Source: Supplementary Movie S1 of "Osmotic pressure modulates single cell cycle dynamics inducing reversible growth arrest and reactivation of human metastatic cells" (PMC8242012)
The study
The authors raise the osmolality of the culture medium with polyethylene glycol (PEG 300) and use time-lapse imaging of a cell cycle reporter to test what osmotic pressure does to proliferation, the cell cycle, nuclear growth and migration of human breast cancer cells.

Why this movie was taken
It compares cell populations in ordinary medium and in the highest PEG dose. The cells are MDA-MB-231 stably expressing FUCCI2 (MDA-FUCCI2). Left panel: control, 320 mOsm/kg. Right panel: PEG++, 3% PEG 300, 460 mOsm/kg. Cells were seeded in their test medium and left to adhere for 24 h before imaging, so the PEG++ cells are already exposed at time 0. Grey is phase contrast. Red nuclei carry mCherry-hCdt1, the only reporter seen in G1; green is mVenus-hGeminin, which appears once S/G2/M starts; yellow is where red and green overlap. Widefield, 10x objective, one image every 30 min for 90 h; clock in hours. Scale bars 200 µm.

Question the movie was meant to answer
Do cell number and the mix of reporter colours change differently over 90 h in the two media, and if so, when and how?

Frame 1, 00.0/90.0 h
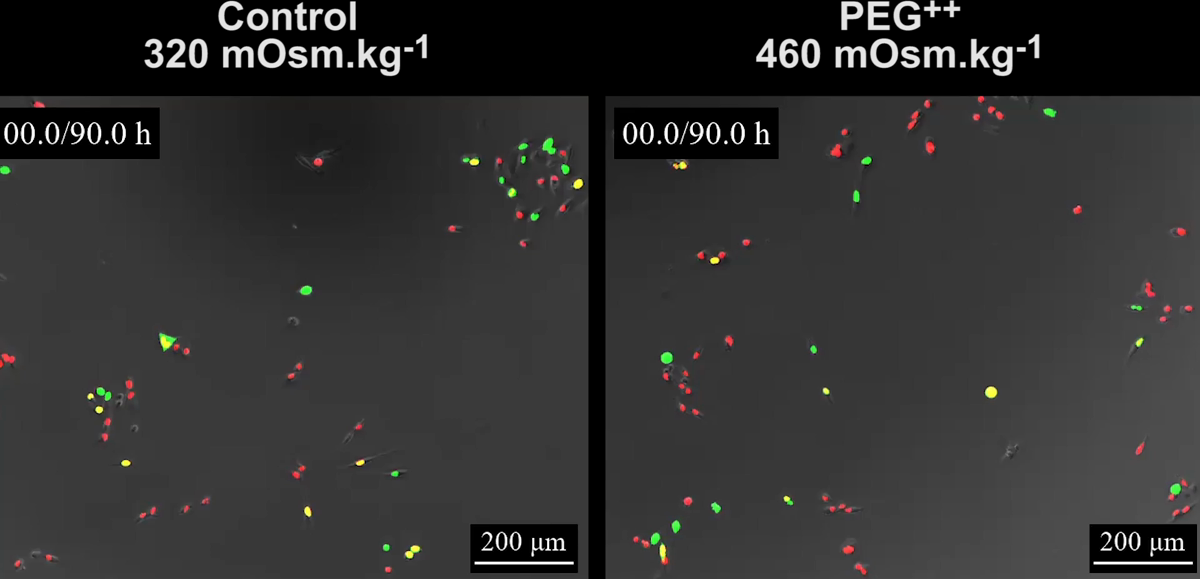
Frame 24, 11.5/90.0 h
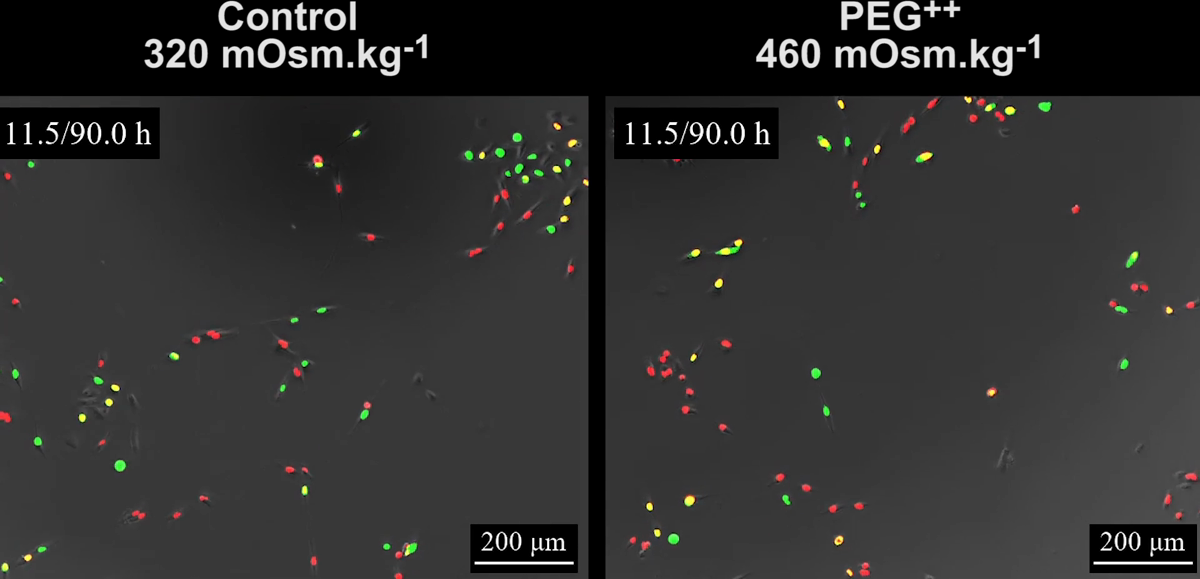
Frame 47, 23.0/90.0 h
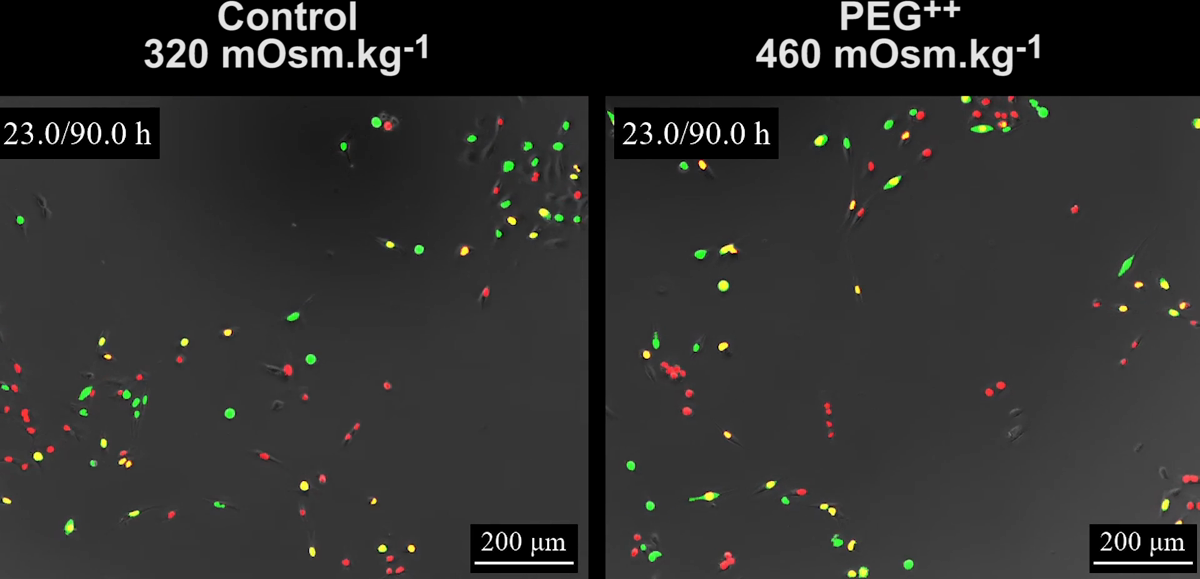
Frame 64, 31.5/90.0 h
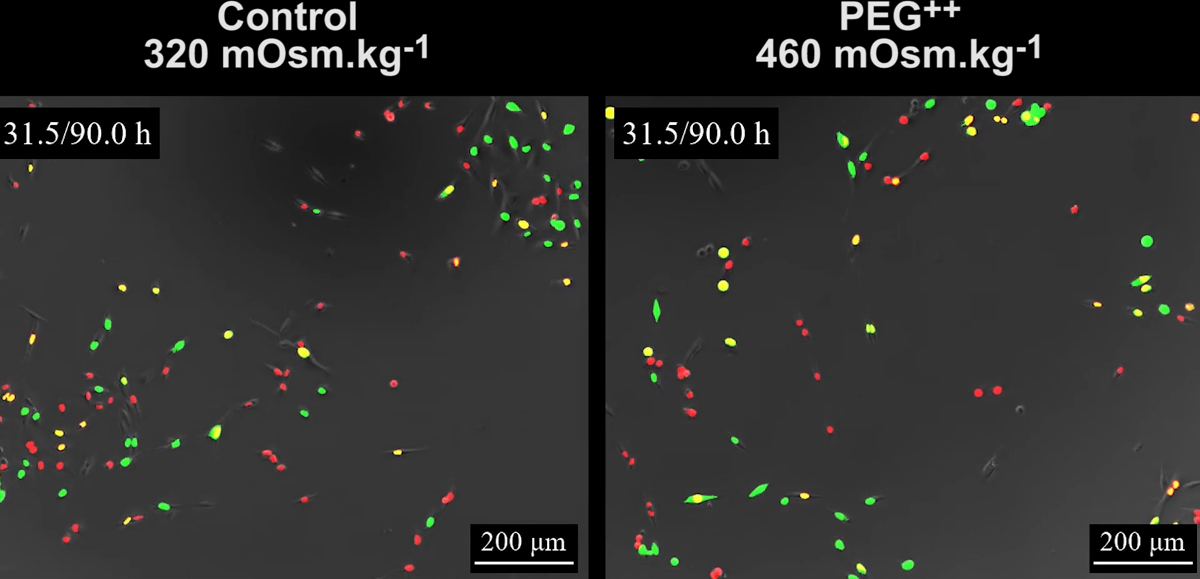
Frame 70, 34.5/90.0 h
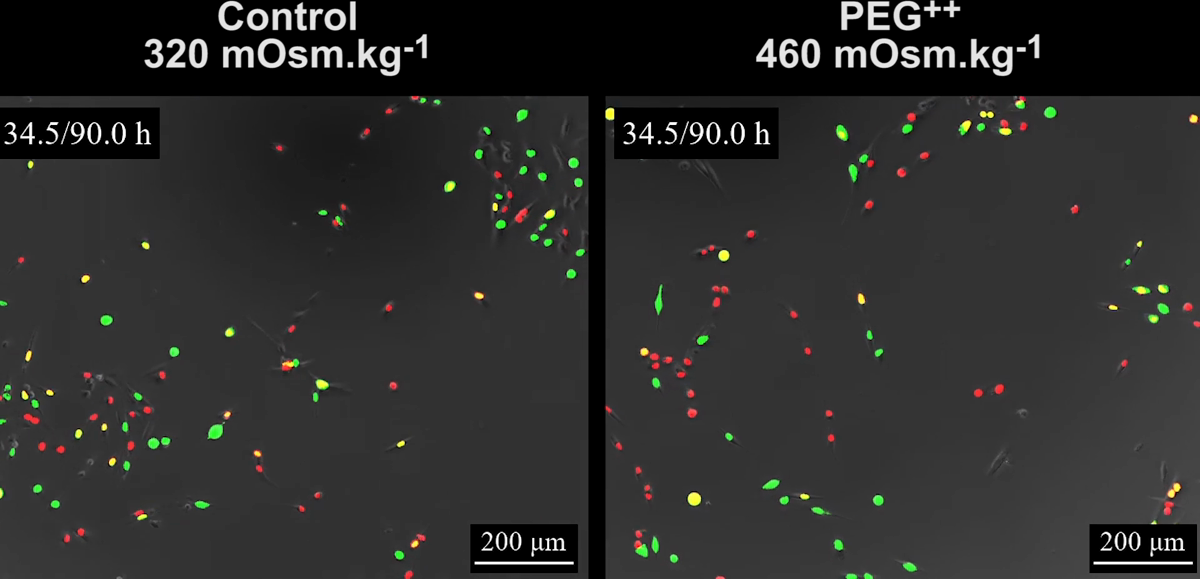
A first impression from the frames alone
Geminin rises soon after birth and is lost about 10 h later without division. Seen: geminin reappears at about 10.5 h in one newborn daughter and is gone by 21 h. No division occurs, and the cell is then hCdt1-only. Established: geminin stability requires low APC/C-Cdh1 activity, and its loss without mitosis implies APC/C was reactivated. Inference: the cell made an abortive commitment to S phase or withdrew from S/G2, possibly re-entering a G1-like state with replicated DNA. That would make it appear as G1 in the reporter counts.

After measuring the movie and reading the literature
Newborn stressed cell's weak S-phase signal fades undivided
In high-osmolality medium, in the one newborn cell pair examined, one cell showed the geminin marker for about 9 hours and lost it without dividing, but the sharp on/off switch in the movie comes from a display cutoff on a weak signal that never quite went away after birth, and nothing shows that the cell began copying its DNA.

The tests that would settle the cause could not be run: raw two-channel intensities, DNA content or PCNA, an APC/C readout, and a matched count in control. What follows is one pair of sister cells.

A mother cell in the high-PEG panel, round and yellow from the start, divides at frames 17-20. Its daughters first show only red; green appears on one at frame 22, drops out at 23, returns at 24 and is gone at 41. No division is seen to frame 180. The first reader saw this correctly.

The movie's colours are nearly binary. Movie S3's PEG++ half shows the same pair in graded display. There geminin falls steeply at division but not to baseline: peak about 42 at 1-2 h, against at least 153 in mitosis. It stands at 65-77 in the separated daughter at 8.5-11 h and reaches background by about 16 h. One cutoff between 44 and 56, chosen afterwards, fits 46 of 46 time points. The sudden gain and loss are therefore threshold crossings.

Whether geminin truly rises is less certain. Integrated green of the pair doubles from 3 to 9.5 h, and the green daughter holds 24-26k units against 11-15k in either daughter soon after birth. Against this, red fluctuates between 36 and 53k, mask area grows by 27%, graphics hide up to half the pair, and the brightest moment is when the nuclei are stacked.

Abortive S phase is not excluded but not favoured. Onset is 2.5-3.5 h after birth, while dividing PEG++ cells spend about 13-34 h in G1; hCdt1 shows no clear fall; the sister's weaker green fades too. Residual geminin after birth is ordinary in this line: S2 shows it decaying, and Figure 2B-C plots it, with a small early bump in 2B. I infer incomplete, uneven geminin destruction in early G1 after a slow mitosis. Loss without mitosis implies destruction exceeding synthesis, as the reader said, but not replicated DNA.

The paper shows the pair as a migration example; I found no comment on the pulse in the text read. Figure 1, which shows this experiment, was not opened. The nearest opened paper reports a geminin-reporter pulse on quiescence exit in MCF-10A.

Of ten PEG++ candidates viewed, two others lose the mask without visible division, births unknown. A control cell in S3 may also stay green early (unmeasured). No claim about osmotic stress as cause is warranted.

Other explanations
1) Geometry only (about 30%): stacking, rounding, focus and nuclear re-import lift a roughly constant residual over the cutoff. For: the maximum coincides with stacked nuclei, red also brightens locally then, mask area grows. Against: green stays at 65-77 for 2.5 h after the nuclei separate, above the 41-42 at 1-2 h. Needs raw two-channel data; not available.
2) Abortive S-phase entry or S/G2 withdrawal with replicated DNA (about 15%). For: signal gained and lost without mitosis. Against: onset 2.5-3.5 h after birth, while PEG++ dividing cells have G1 of about 13-34 h (read off Fig 2G); pair signal about a third of the clipped mitotic value or less; no clear fall of hCdt1. Needs PCNA and DNA content; not available.
3) Neighbour, debris, missed division (about 5%): two separate red nuclei and no third cell in sampled frames.
The first reader's sudden reappearance and loss are thresholding; the loss itself is gradual and real.

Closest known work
Nearest, opened by keyword passages: PMC12488482. MCF-10A cells leaving quiescence show a transient geminin-reporter rise at 1-6 h, lost again before G1/S, through partial mTOR-dependent APC/C inactivation. Same: early reporter pulse without division. Differs: quiescence exit, not post-mitosis or osmotic stress, and they report it only in the first cycle. Left as new here: one post-mitotic example in PEG, cause untested.
PMC5983510 (opened by passages): model citing Cappell 2016, stress returns cells to quiescence only before APC/C-Cdh1 inactivation.
PMC3083515 (abstract only): geminin present in G1 of mouse pluripotent cells.
PMC7213986 (abstract only): stress-mediated exit to quiescence in G1.
PMC8242012 (source, opened).

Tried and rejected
Duplicate frames: none flagged. Global green jump: none at 40-41. Whole-array analysis ran out of memory, redone in a check. Pure leftover decay: first reading from S2, weakened by a check. Counting events per medium: rejected, since nearest-neighbour tracks break more in control (340 tracks, 6556 cell-frames) than in PEG++ (281, 9537). Losses at f105 and f146 look real; f66 flickers. Possible counter-evidence left unmeasured: in the control half of S3 a yellow-green cell lies beside the tracked daughter from about 1.5 to 10 h; if it is the sister, early green is not specific to PEG. Searches 28-31, 36, 37 did not return this exact event.

